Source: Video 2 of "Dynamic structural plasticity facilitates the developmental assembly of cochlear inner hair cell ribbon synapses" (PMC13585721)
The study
The authors use live three-colour imaging of organotypic cultures of the early postnatal mouse organ of Corti to follow presynaptic ribbon precursors in cochlear inner hair cells (IHCs) while synapses are developing.

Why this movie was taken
It is part of the basic description of ribbon precursors within one IHC, with no drug applied. The culture is from an Ai32-VC-KI-PSD mouse (postnatal day 6, 2 days in vitro). Gray: IHC membrane (ChR2-YFP). Magenta: ribbon precursors (virally expressed RIBEYE-tdTomato). Cyan: software-rendered surfaces of the postsynaptic density (PSD95-HaloTag with JF646 ligand). White dots appear to be the software's detected precursor positions; rainbow lines are their tracks, coloured by time (blue early, red late). One 3D view in a box outline, from spinning-disk stacks; the authors' processing includes bleaching and drift correction. About 77 s per frame, 90 min in total; clock at lower right. Scale bar 3 µm.

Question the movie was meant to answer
How do the number, size, position and movement of ribbon precursors behave over time, and does this differ between places in the cell, such as near or away from the membrane and the PSDs?

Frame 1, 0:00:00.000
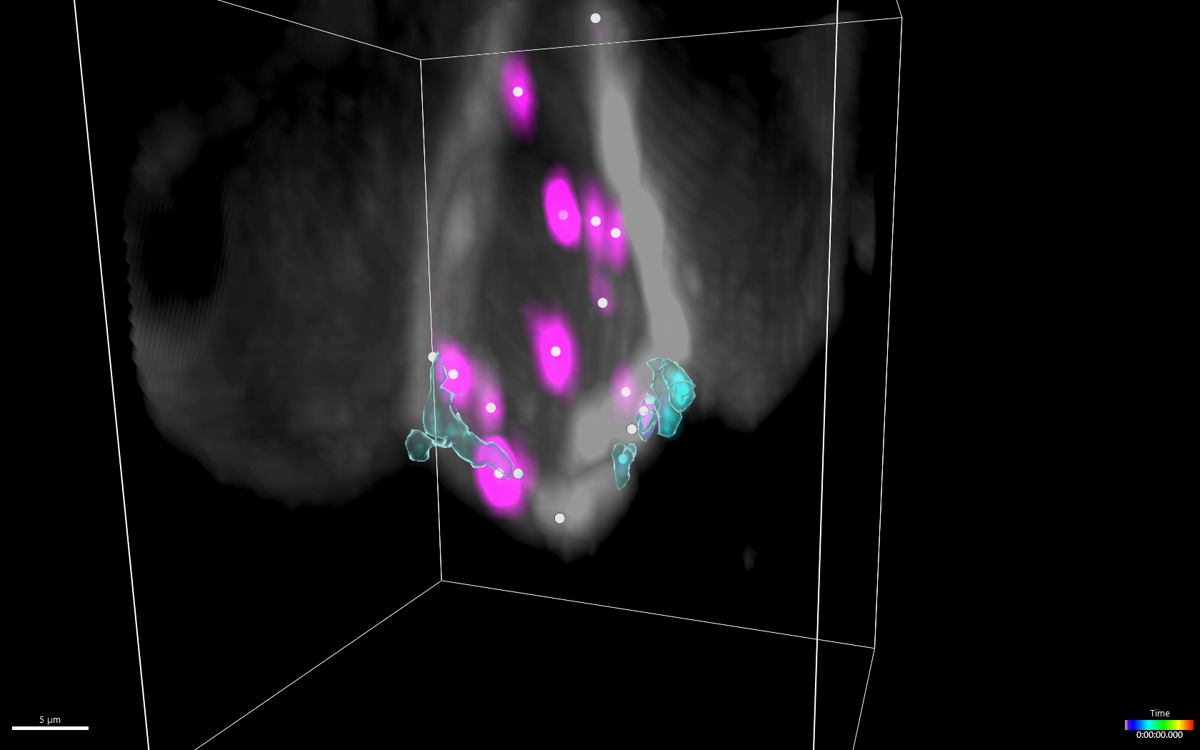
This is the basal, synaptic half of a developing inner hair cell, outlined by ChR2-YFP in its membrane and flanked by YFP-positive neighbours, probably also hair cells. At maturity, each ribbon, a scaffold built mainly from RIBEYE, tethers glutamate vesicles at an active zone facing a spiral ganglion neuron's bouton. Around this age, before hearing onset, ribbons are still being assembled. In earlier live imaging of young inner hair cells, about 80% of precursors moved, roughly half of those along microtubules, and they fused and split often (PMC11042220). The tracking asks whether movement, size and number depend on proximity to the membrane and to PSD95-marked postsynaptic densities.

The cell is caught mid-assembly. RIBEYE-tdTomato precursors of very unequal brightness are spread over several micrometres, from the cell's middle to its base, so much of the supply is not yet synaptic. Several have no PSD outline nearby, while others overlap or adjoin the PSDs clustered on both sides of the base. In this projection, overlap does not prove anchoring, and a precursor that looks central may lie against the near or far membrane. The precursors' shared elongation is probably axial blur, so shape and absolute size are unreliable. The scale bar, taken as the stated 3 µm, makes the cell about 10 µm wide; the 5 µm printed on it would make it an implausible 16 µm. No tracks exist yet.

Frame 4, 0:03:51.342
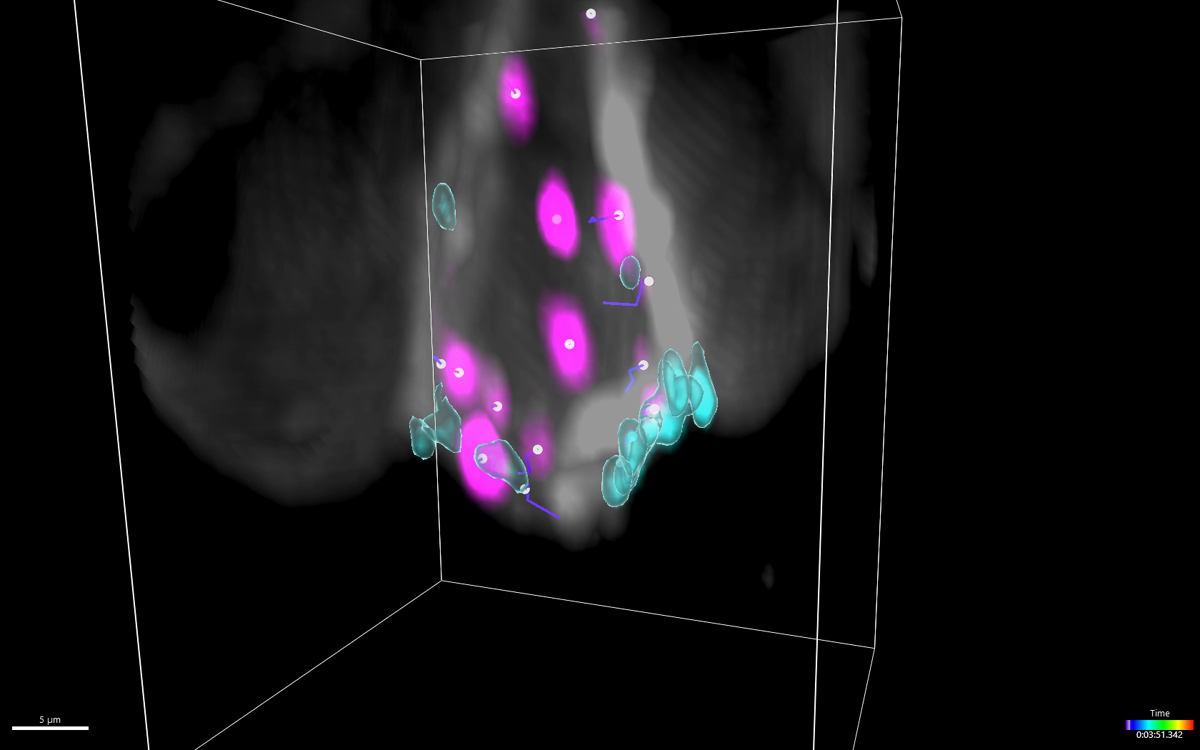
The precursor pool splits into mobile and nearly stationary members, and small size seems to favour movement. A dim precursor crosses about 1.4 µm to the lateral membrane within one sampling step, turns about 1 µm along it, then stalls. Another very weak one, at the basal tip, moves about 2 µm over two samples toward the largest basal precursor, then slows. Motor transport along microtubules could produce such runs and pauses, but at 77 s sampling so could diffusion with transient capture. The large central precursors mostly jiggle, probably because bulk or tethering restrains them.

The largest basal body, double at the start, opens after one sample into a large and a dim precursor nearly 2 µm apart. This could be fission, which earlier imaging of inner hair cells found about as often as fusion (PMC11042220), or two precursors moving out of overlap.

Two neighbouring precursors by the lateral membrane, about 1 µm apart, close their gap and end as one brighter RIBEYE-tdTomato spot with a single detection. This is a candidate fusion, though overlap in depth could mimic it until they stay together.

The PSD outlines split and join too quickly for real remodelling. This probably reflects thresholding, so the new isolated outlines are doubtful contacts.

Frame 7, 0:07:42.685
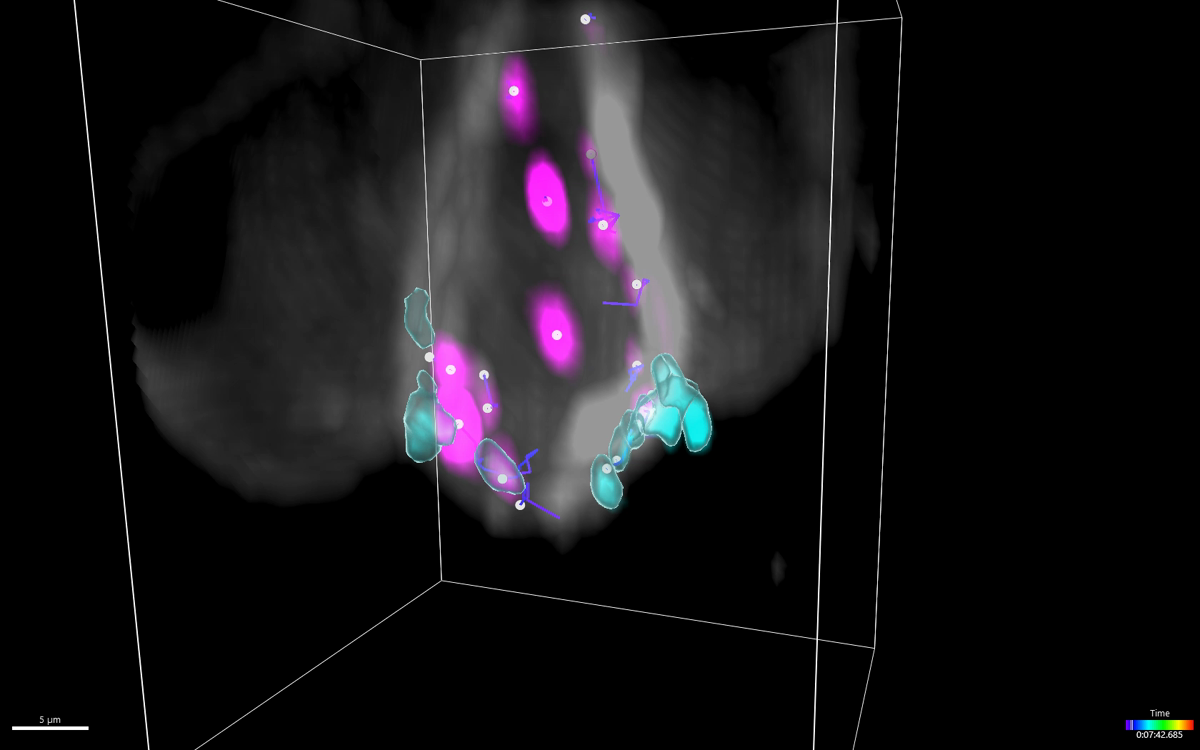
The precursor pool keeps rearranging, with meetings that do not necessarily last. The candidate fusion by the lateral membrane does not hold: its elongated RIBEYE-tdTomato body dims and resolves into a larger remnant and a faint precursor nearly 3 µm farther from the base, so my earlier coalescence reading now looks more like transient contact or overlap in depth, though true fission is possible. The roughly straight departure suits motor transport, but two sampling steps cannot show it.

At the base, large size does not guarantee immobility. The brightest precursor leaves a PSD outline and moves about 1.2 µm toward the neighbour above, well beyond the cell's drift of about 0.2 µm. Their signals now touch but keep two detections, so this is approach, not proven fusion. A dimmer precursor moves into overlap with the vacated PSD and stays there for two samples. Overlap therefore need not mean anchoring; capture probably begins reversibly. The central precursors move less, under about 1 µm.

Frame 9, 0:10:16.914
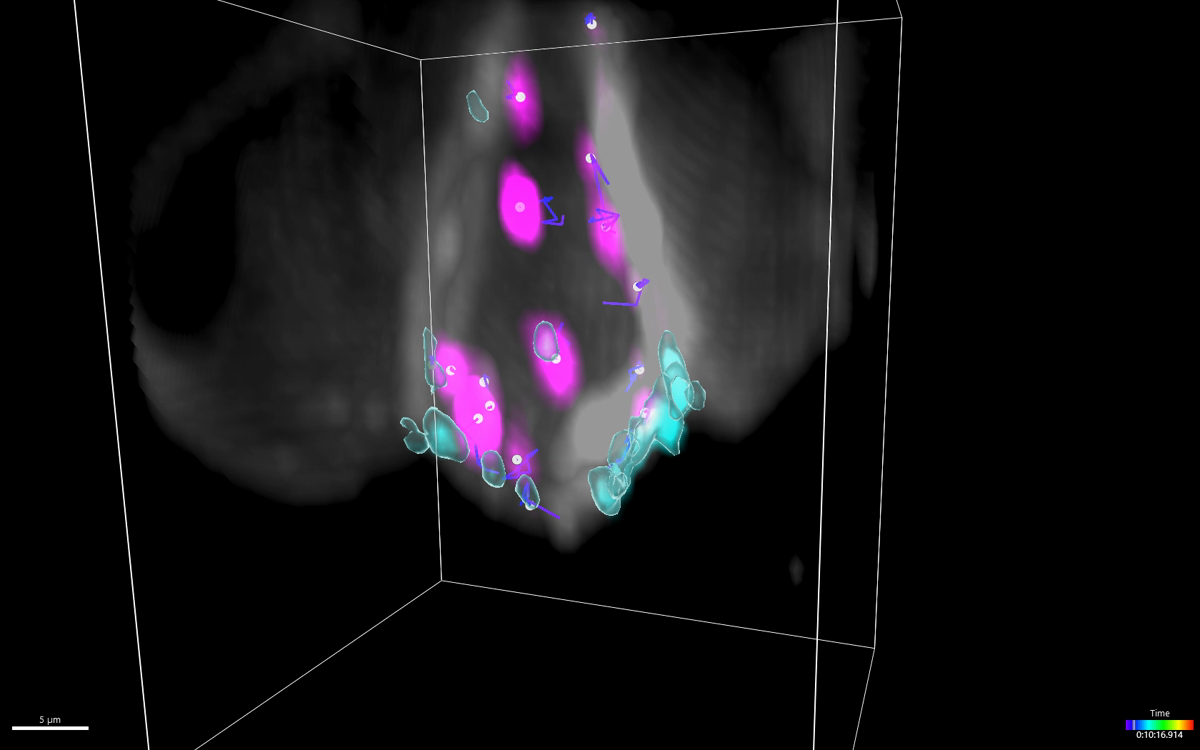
Mobility now extends to the large central precursors, so bulk does not fix a precursor in place. The upper central one sits still, then steps about 1.4 µm sideways toward the opposite lateral side in a single sample, while the one below shifts roughly 1 µm baseward over two samples, more than the cell's drift. My note that these move less held only for that earlier window. Rest broken by a step could mean brief motor engagement or release from a tether.

By the lateral membrane, the faint precursor comes back to about 1.6 µm from its partner, then retreats to nearly 3 µm. This fits two separate precursors shuttling better than fission, and back-and-forth transport better than one-way delivery.

At the base, the brightest precursor shifts inward over two smaller ones, still detected separately, and the dimmer one slips off its PSD outline, supporting reversible association. The outlines keep changing shape, so part of that loss may be segmentation. The new outline over the lower central precursor is probably noise or depth overlap, not a synapse.

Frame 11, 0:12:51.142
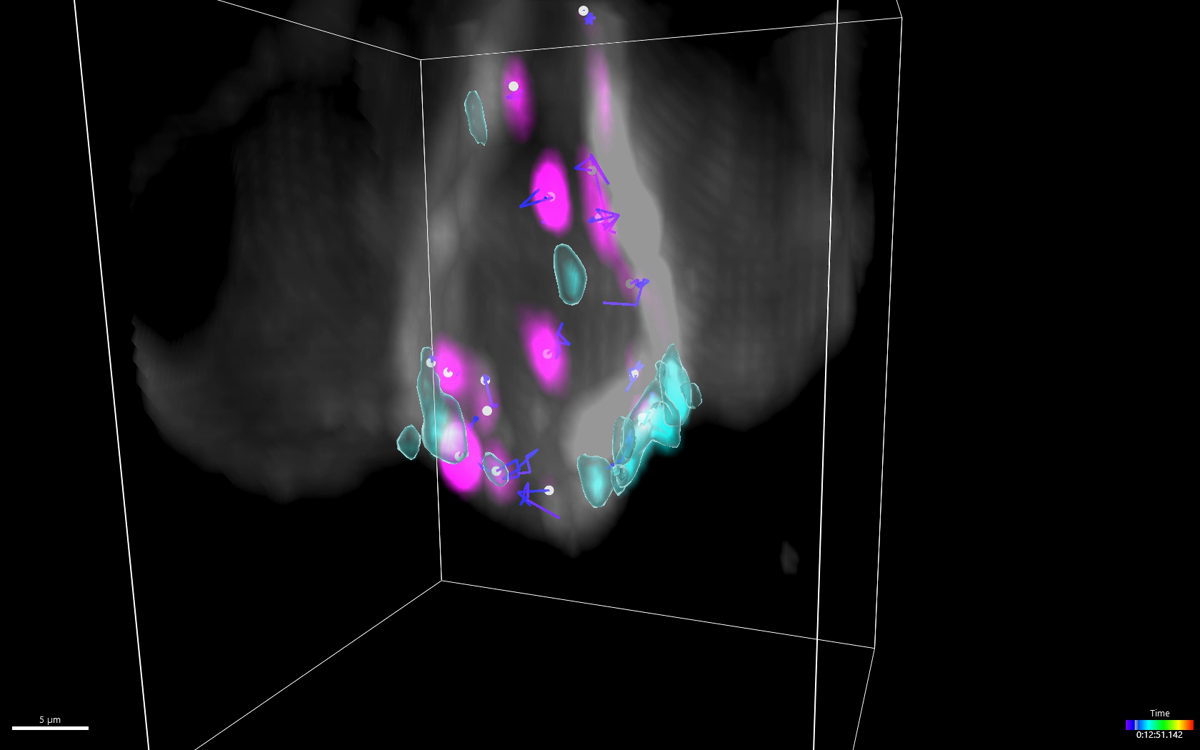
Precursors make excursions and return, so large displacements add up to little net delivery. At the base, the brightest RIBEYE-tdTomato precursor lingers for one more sample, then drops about 1.8 µm in a single step back onto the PSD it had left. This uncovers the dimmer precursors it had overlain, still as separate spots, so that approach ended without visible fusion. The dimmer basal precursor also regains overlap with a PSD outline. Revisiting fits a favoured zone near the membrane with weak, repeated capture, although confined motion in a crowded base could produce the same pattern.

The upper central precursor, far from convincing PSDs, likewise reverses about 1.1 µm of its 1.4 µm sideways step over two samples. Return is therefore not unique to synaptic sites, and my "release from a tether" reading is weaker; bidirectional motor pulls or a compliant cytoskeletal cage are probably likelier. By contrast, the basal-tip precursor moves about 1.2 µm away from its fading PSD outline.

Isolated PSD outlines over the cytoplasm appear at new places, one for a single sample and another, near the upper central precursor, for two. None is yet a credible stable contact.

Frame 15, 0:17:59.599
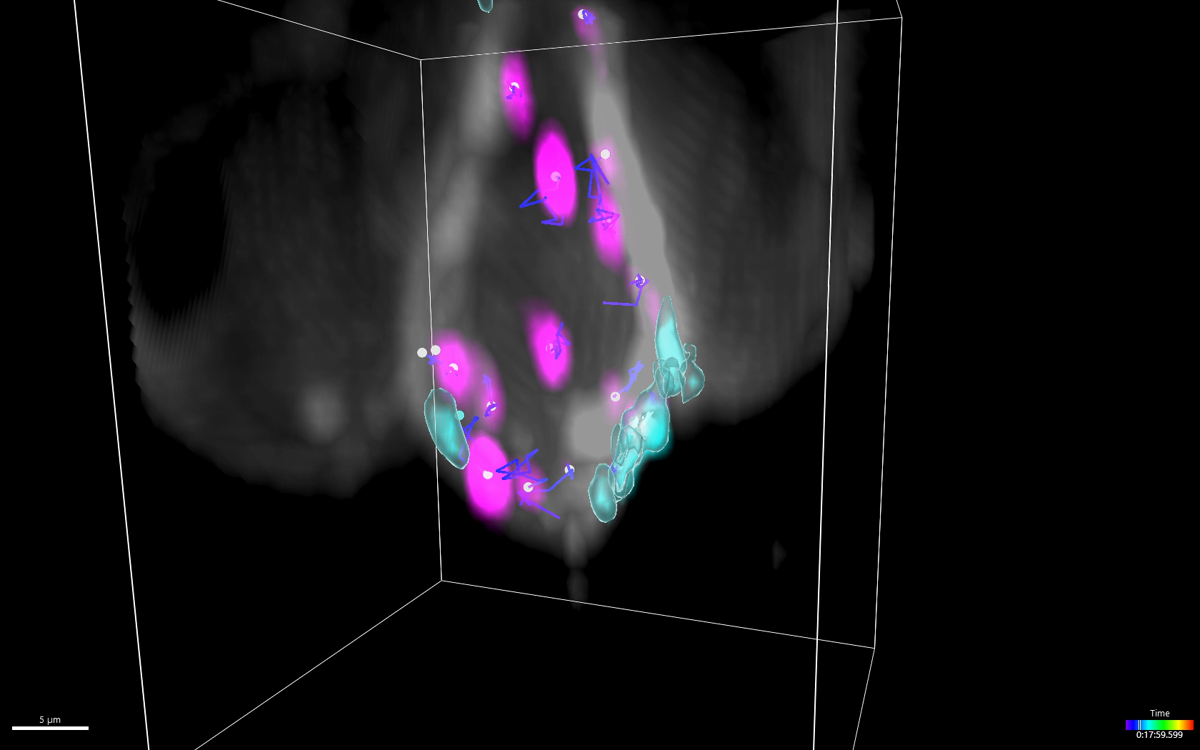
Precursors at the base now move together as well as singly. The brightest RIBEYE-tdTomato precursor creeps about 1.4 µm off its PSD outline toward the basal tip over successive samples, while that outline stays put. The dimmer precursor ahead of it shifts about 2 µm the same way, then gives back about 0.8 µm. Shared direction suggests a common cytoskeletal track or local cytoplasmic flow; slight deformation of the base could contribute. The return to the PSD was therefore not lasting capture.

Along the lateral membrane, the faint precursor rejoins its partner in one elongated body, then retreats nearly 3 µm. This second meeting without lasting union strengthens the shuttling reading.

On the inner side of the basal group, two small precursors held a little over 1 µm apart end as one detection. This could be fusion, but a missed spot is equally possible until the pairing persists.

The upper central precursor creeps about 0.8 µm away from the base; the lower one barely moves, so local surroundings probably matter alongside size.

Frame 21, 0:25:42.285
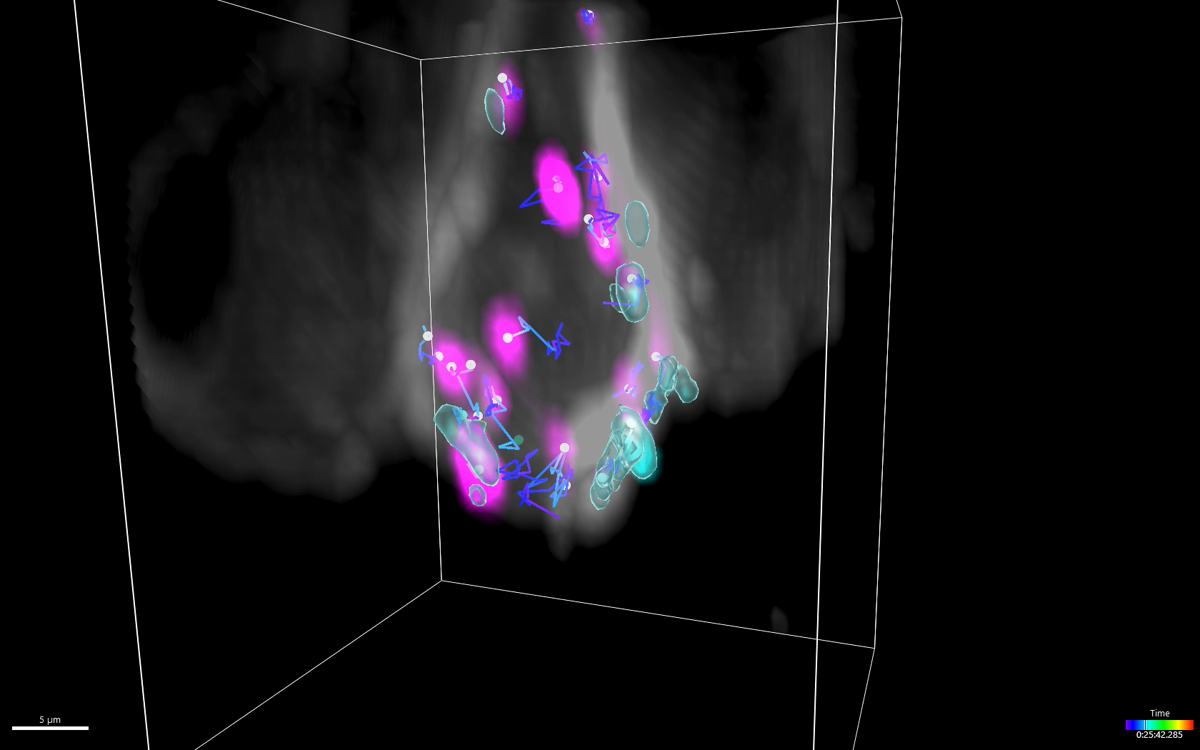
A precursor can change position for several minutes, not just flicker out and back. The lower central precursor, far from the main PSD clusters, holds still until about 0:20, then steps about 1.8 µm toward the opposite lateral side in one sample. It stays displaced for the rest of the interval, beyond the cell's drift. A brief motor run followed by capture in a new cytoskeletal pocket is my guess. The upper central one moves under 1 µm, so the two behave independently.

At the base, the brightest precursor stays within about 1 µm while the dimmer one moves about 2 µm away from it, stepping back partway before ending there again. This weakens my shared-flow reading. The bright one regains PSD overlap mainly because the outline extends over it, so that is not recapture. The two small basal precursors that had become one detection are two again within a sample or so, so they had not fused.

Along the lateral membrane, detections about 1 µm apart suggest another close meeting without fusion. An outline over the stalled precursor there lasts three samples; PSD contact is possible but unproven. Long tracks in the crowded base may be linking errors.

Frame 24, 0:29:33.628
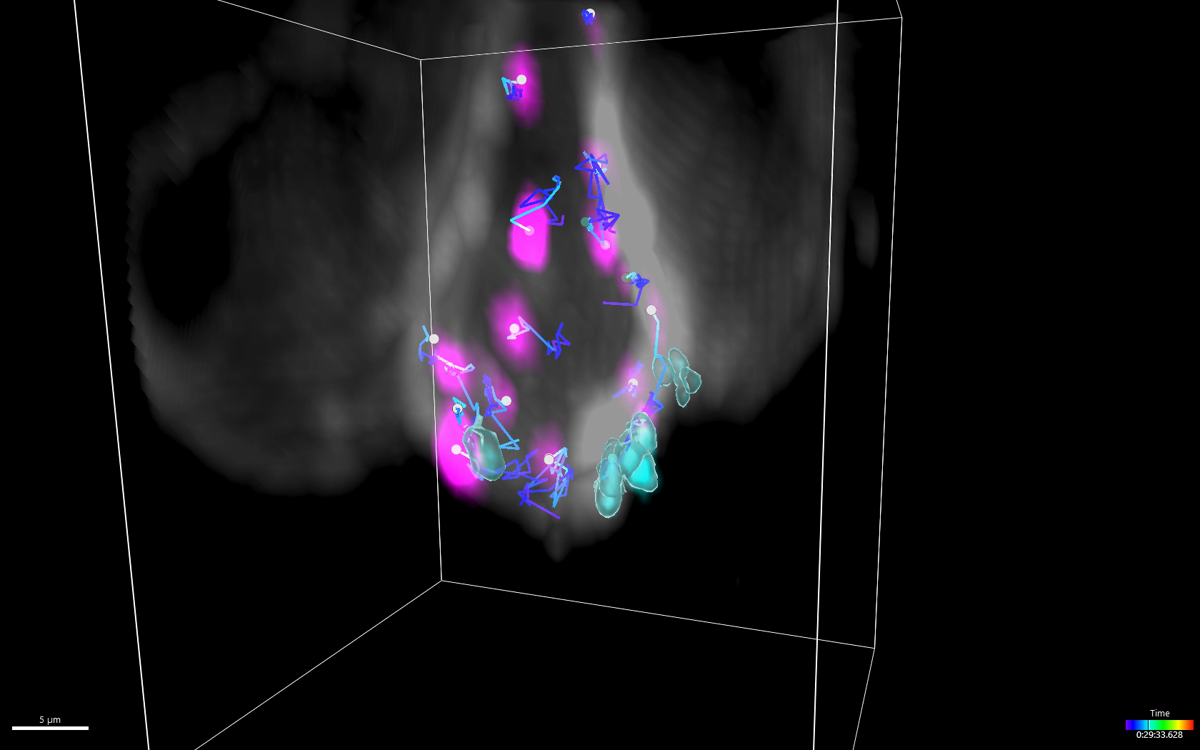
Precursors in this interval move in a sustained way over several samples, but not toward a common target. The upper central RIBEYE-tdTomato precursor, quiet before, takes two steps of about 0.9 and 1.4 µm baseward and toward the opposite lateral side, then steps partly back sideways while still descending, a net shift of about 2 µm. Its lower neighbour moves under 0.5 µm, so bulk flow is unlikely. Successive steps in one direction suggest motor-driven transport, though diffusion remains possible.

Along the lateral membrane, a dim precursor travels the other way: it holds still beside the PSD cluster, then runs about 2 µm away from the base, mostly in one step. Traffic is thus bidirectional, as on hair-cell microtubules in zebrafish (PMC12286606), and nearness to PSDs does not hold it.

The brightest basal precursor shifts about 0.9 µm outward, mainly in the last step, and slides partly off its PSD outline. The outline over the stalled lateral precursor nearly vanishes at once, weakening that possible contact. RIBEYE signal falls by about a third across the whole cell in one sample near 0:27, too uniformly for biology, so the fewer detections at the base need not mean merging.

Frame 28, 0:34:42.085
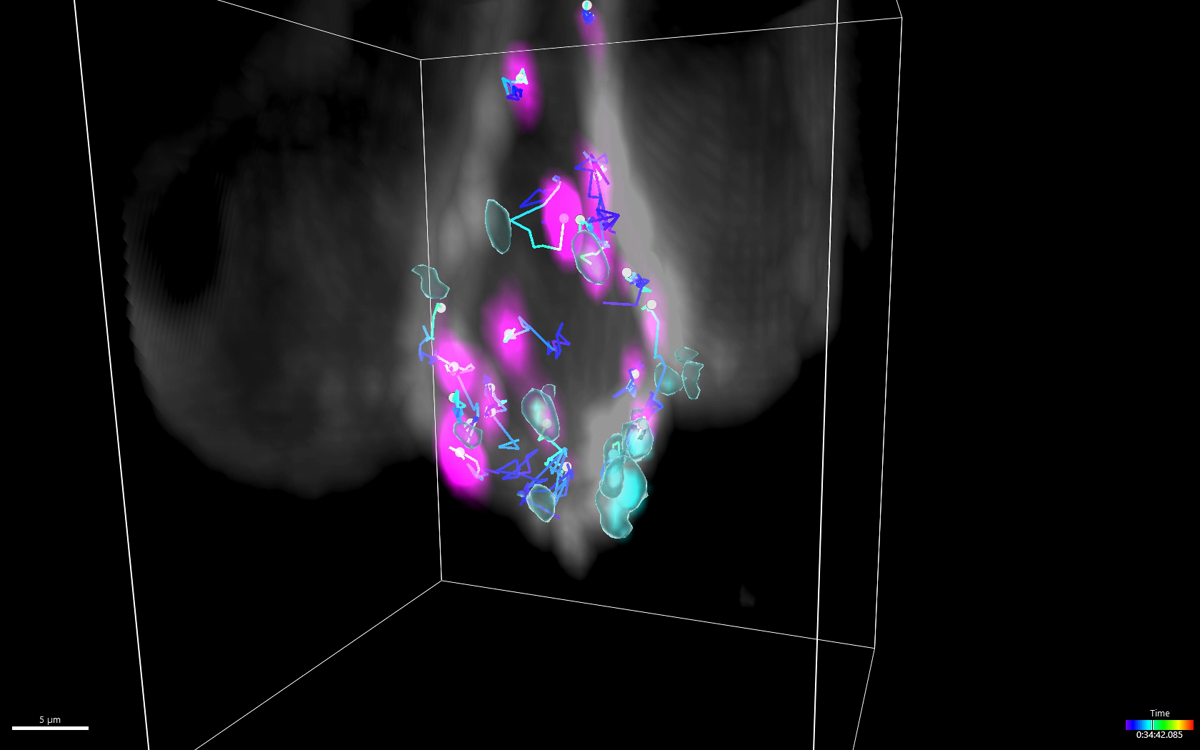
The precursor pool keeps exchanging position without lasting contact. The upper central RIBEYE-tdTomato precursor undoes the sideways part of its earlier run: it descends about 0.6 µm, moves about 1 µm toward the lateral membrane over two samples, then about 1 µm away from the base. It ends beside the lateral pair, touching in projection but detected separately, and still over 1 µm baseward of where the run began. Its lower neighbour stays within about 0.5 µm, so this is individual motion, probably bidirectional motor pulling, not flow.

The cell is not rigid either: its basal tip draws out by about 1 µm, too far to be whole-cell drift, while the nearby precursors do not follow.

In the basal crowd, two places with single detections now show two. One pair near the tip separates to about 1.5 µm as one member moves inward. This weakens the merging suggested last time, though true fission remains possible.

The brightest basal precursor moves under 0.5 µm although the PSD outline beside it shrinks to a fragment, so something other than that contact may restrain it. Bright PSD95 signal along the lateral membrane jumps about 3 µm over the upper precursor, then largely vanishes; it is probably a mobile HaloTag-labelled particle or noise, not a new synapse.

